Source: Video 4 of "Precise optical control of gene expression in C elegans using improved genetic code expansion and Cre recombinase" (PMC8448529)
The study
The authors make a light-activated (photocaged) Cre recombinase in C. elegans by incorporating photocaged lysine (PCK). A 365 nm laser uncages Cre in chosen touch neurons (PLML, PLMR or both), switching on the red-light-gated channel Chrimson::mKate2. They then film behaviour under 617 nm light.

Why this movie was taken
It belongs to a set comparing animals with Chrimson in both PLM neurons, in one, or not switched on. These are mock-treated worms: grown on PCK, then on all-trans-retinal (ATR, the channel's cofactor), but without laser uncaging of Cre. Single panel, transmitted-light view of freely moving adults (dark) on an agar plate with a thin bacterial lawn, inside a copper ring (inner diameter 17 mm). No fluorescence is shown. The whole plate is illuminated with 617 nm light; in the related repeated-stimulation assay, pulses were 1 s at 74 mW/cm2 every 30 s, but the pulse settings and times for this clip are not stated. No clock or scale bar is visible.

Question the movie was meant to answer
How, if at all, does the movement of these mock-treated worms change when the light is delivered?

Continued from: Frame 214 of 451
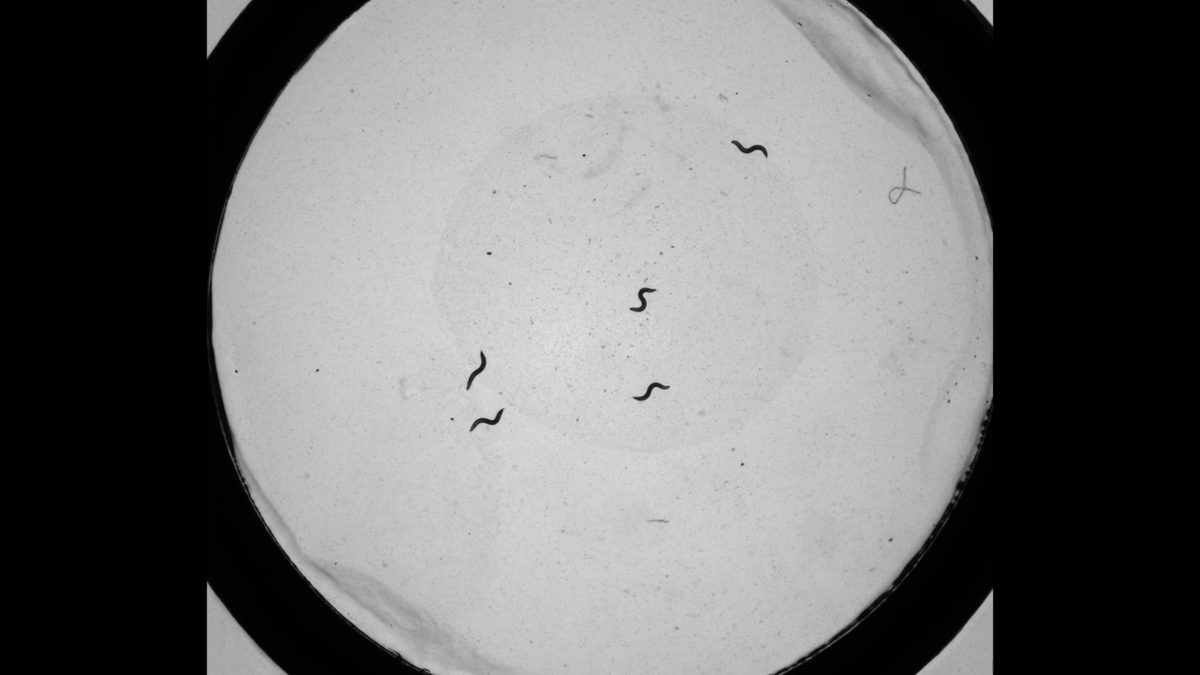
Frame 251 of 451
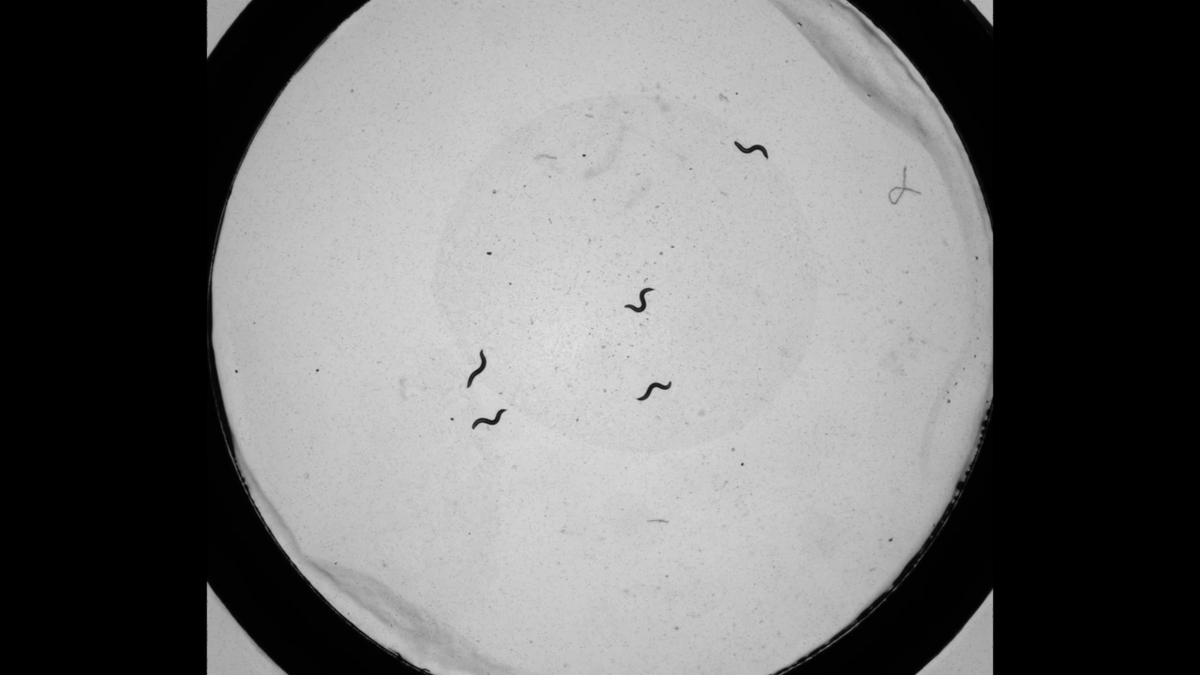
All three resting worms back up slowly during the first two seconds or so after the pulse, if each count was one second. The worm nearest the ring draws its head in by a further 50 µm, then stops. The lower of the lawn-edge pair slides about 50 µm tail first along its own curves from about frame 220, its fine tail bending into a new curve. The upper one follows from about frame 230, by about 35 µm so far.

These slides run at about 1-3 µm per frame, start at different times and go backward, so they are not the fast forward run that PLM drives. They could be chance: the upper of the pair slid about 60-70 µm forward before any light. But three backings close together leave a weak late reaction to light or heat possible. If Cre leaked in other touch neurons, Chrimson in the anterior ones would also favour backing, since stimulating the anterior cells evokes reversal (PMC8827482); that is a guess.

The lower-lawn worm crawls another 80-90 µm forward, about 2-2.5 µm per frame, back near its pace before the light. The central worm's head advances and bends upward while its tail follows, at about 3 µm per frame before it slows. With no forward surge, the worms still behave as if PLM lacks functional Chrimson.

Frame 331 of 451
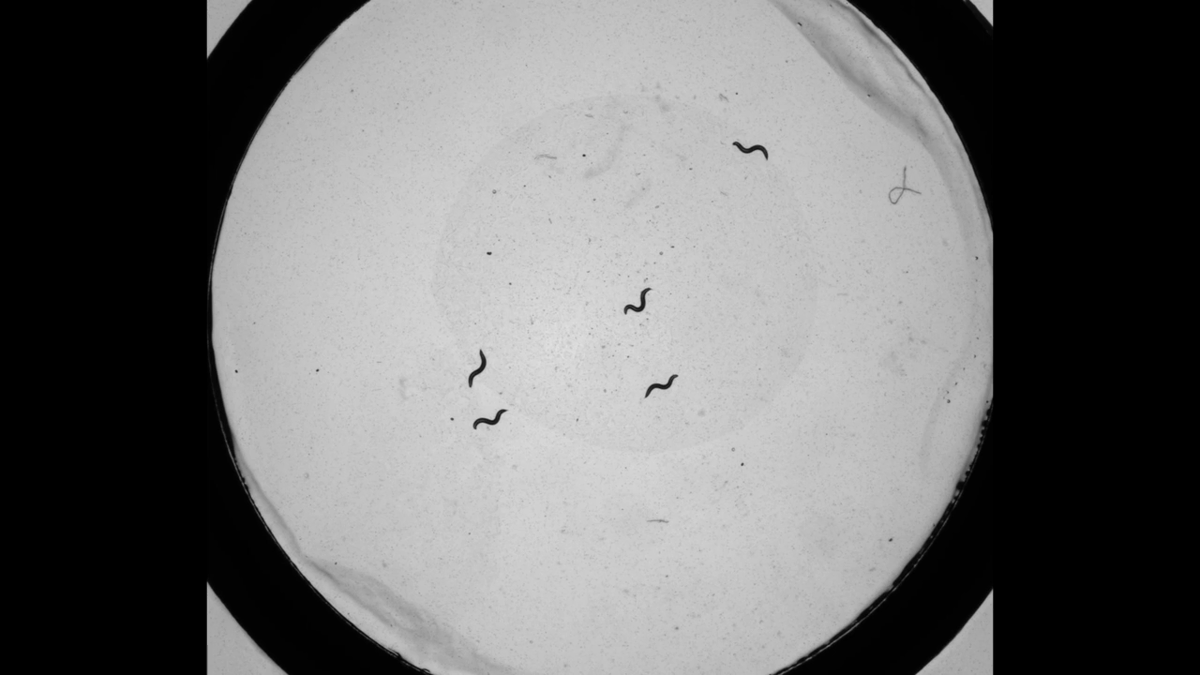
The worms keep dwelling, and a few seconds after the pulse (if each count was one second) no forward surge has appeared. The lower-lawn worm advances almost 0.2 mm head first along the same track, averaging about 2.4 µm per frame, with a short slowing near frame 300. That is its pace before the light, so its motor circuit keeps a steady forward drive.

The central worm slows to under 1 µm per frame, gaining only about 70 µm. Its head swings from one side to the other and now hooks downward, while the tail barely follows. Dorsal and ventral muscle contraction has switched sides at the head, probably a foraging bend made while the body nearly pauses.

The upper of the lawn-edge pair backs a last 20 µm or so, stops by about frame 270, and bends its head to one side. The lower of the pair curls its head a little more without moving along its track. The worm nearest the ring stays where its backing left it and curls its head slightly.

The backing of the three resting worms has thus ended without growing into a full reversal. This staggered, individual activity fits dwelling with PLM lacking functional Chrimson, and gives no sign of a sustained response to red light or heat.

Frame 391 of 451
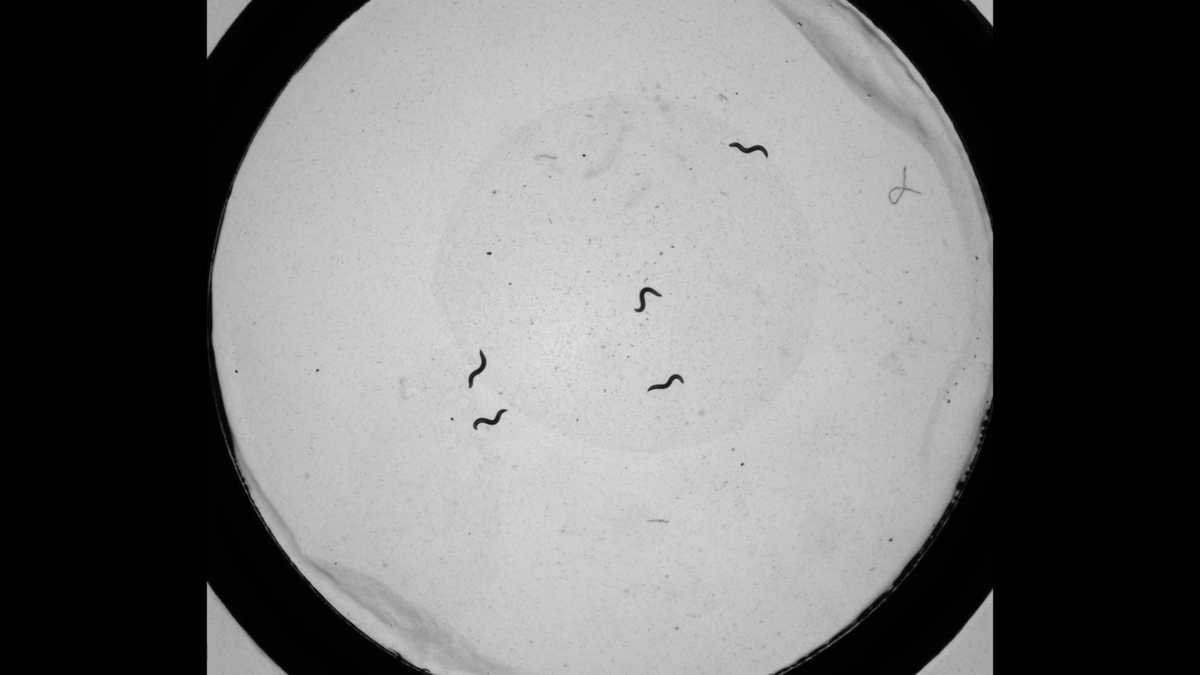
The central worm has begun a true reversal, about five seconds after the pulse ended if each count was one second. Its fine tail, which had been following, now leads into a tightening bend, and the head draws along behind it. From about frame 335 it slides some 0.3 mm backward, speeding up to 8-9 µm per frame, several times faster than it had crawled forward. From other work, AVA drives A-type motor neurons for backing, while AVB and PVC drive B-type motor neurons for forward crawling (PMC5780044), so the balance has probably flipped from the second to the first.

PLM is an unlikely cause: it drives forward movement, and the switch comes late and in one animal. Spontaneous reversals are common in feeding worms.

The lower-lawn worm gains about 160 µm along its usual track at a steady 2.7 µm per frame. The worm nearest the ring creeps forward again by about 55 µm and extends its head into the lawn. The lawn-edge pair hardly moves along its track, although the upper one bends its head from side to side. With no forward surge, the behaviour still fits PLM lacking functional Chrimson.

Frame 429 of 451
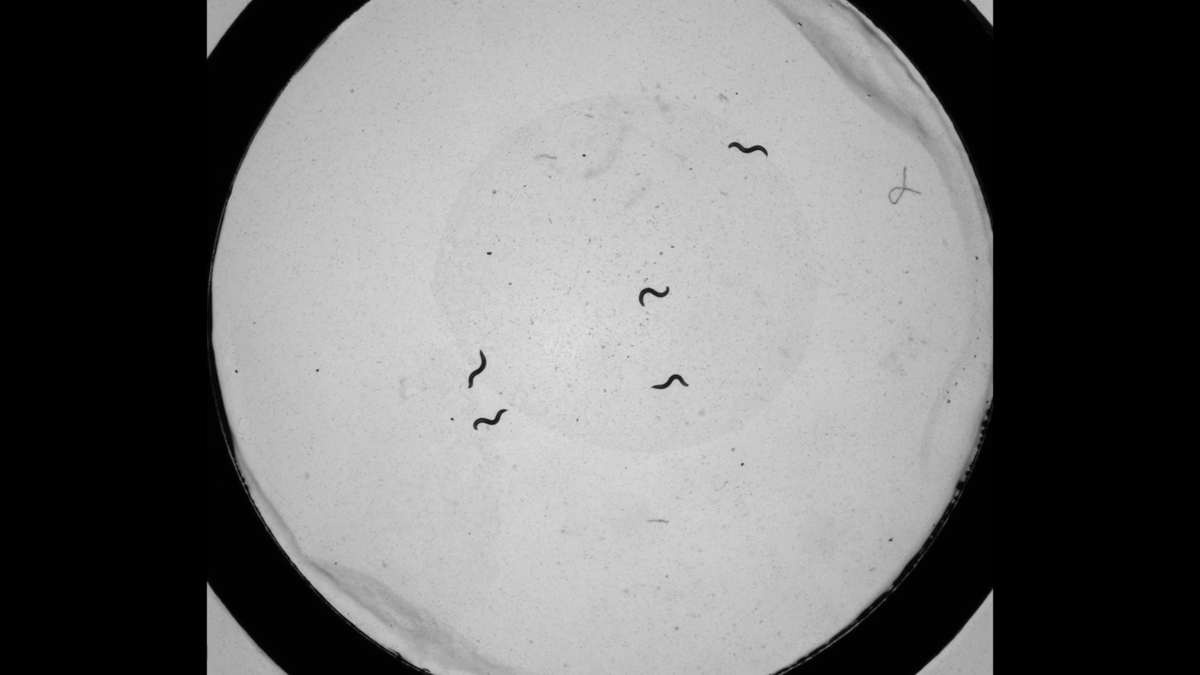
The central worm keeps reversing, so the switch was a sustained change of motor state, not a brief twitch. It backs a further 0.2 mm or so, at 5-6 µm per frame. Its leading tail swings over to hook the opposite way, while the head first straightens and then curves to follow the main bend. The body wave now passes from tail to head, as A-type motor neurons would produce, with dorsal and ventral muscle contracting in turn. The worm retraces much of the path it had crawled forward.

The lower-lawn worm crawls about 105 µm further forward along its usual track, still at a steady 2.8 µm per frame. The worm nearest the ring creeps forward another 25 µm or so while its head bends, and the lawn-edge pair holds nearly still.

These worms keep their own rhythms, with no common change at this stage, about seven to eight seconds after the pulse (if each count was one second). That still fits spontaneous behaviour without functional Chrimson in PLM.

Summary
PLM touch neurons normally excite the forward command circuit, which drives motor neurons and a wave of dorsal-ventral muscle contraction. In these mock-treated worms, Cre should have stayed caged, leaving PLM without Chrimson. The fine tail separates tail from head, so forward and backward can be told apart. The countdown steps are about 30 frames apart, so if each is one second the clip lasts about 15 s.

During baseline (frames 1-152), the lower-lawn worm crawled forward, the central worm crept forward around its own C bend, and the other three mostly rested, one sliding about 60-70 µm forward. The light was on for frames 153-184, about 1 s, and no worm surged or reversed. The lower-lawn worm kept going forward, covering about 1.1 mm over frames 1-429, or 2.7 µm per frame on average. Between about frames 195 and 270, the three resting worms each backed by roughly 50-130 µm. From about frame 335, some 6 s after light onset, the central worm reversed at up to 8-9 µm per frame and was still reversing at the end.

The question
The light produced no forward touch response. In the companion movie of animals with Chrimson in both PLMs, worms jump to about 10-16 µm per frame within about ten frames of the same moment. Here the lower-lawn worm went only from about 2.5 to nearly 4 µm per frame during the light, the central worm from about 2 to 3, and the three resting worms did not surge. Their slow backing afterwards is opposite to PLM's effect. The central worm's reversal was too late and isolated to attribute to the light.

The movie answers clearly for a strong, immediate escape, but only partly for weak effects: it has five worms and one pulse. It fits PLM without functional Chrimson, but cannot prove it without fluorescence.

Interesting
1. The central worm's reversal was the fastest movement of the clip and took it back along its own path, as command neurons probably shifted from the AVB-PVC to the AVA state. That it reversed is clear; the trigger is not. Imaging AVA and AVB calcium would show the switch.

2. All three resting worms backed up slowly within about three seconds after the pulse, starting near frames 197, 220 and 230, and two crawlers quickened slightly around it. Mild arousal by light or heat, or leaky Chrimson in anterior touch neurons, is possible, but chance is not excluded, since one of the three made a similar-sized forward slide before the light. Sham pulses, worms without ATR and many more animals would test this.

3. Activity differed between neighbours: the lower-lawn worm crawled forward steadily, while the lawn-edge pair almost rested. This could reflect different feeding or arousal states, or local food and oxygen. The difference is clear, but its cause is a guess. Longer tracking with pharyngeal pumping counts, on uniform lawns and at controlled oxygen, would separate these.

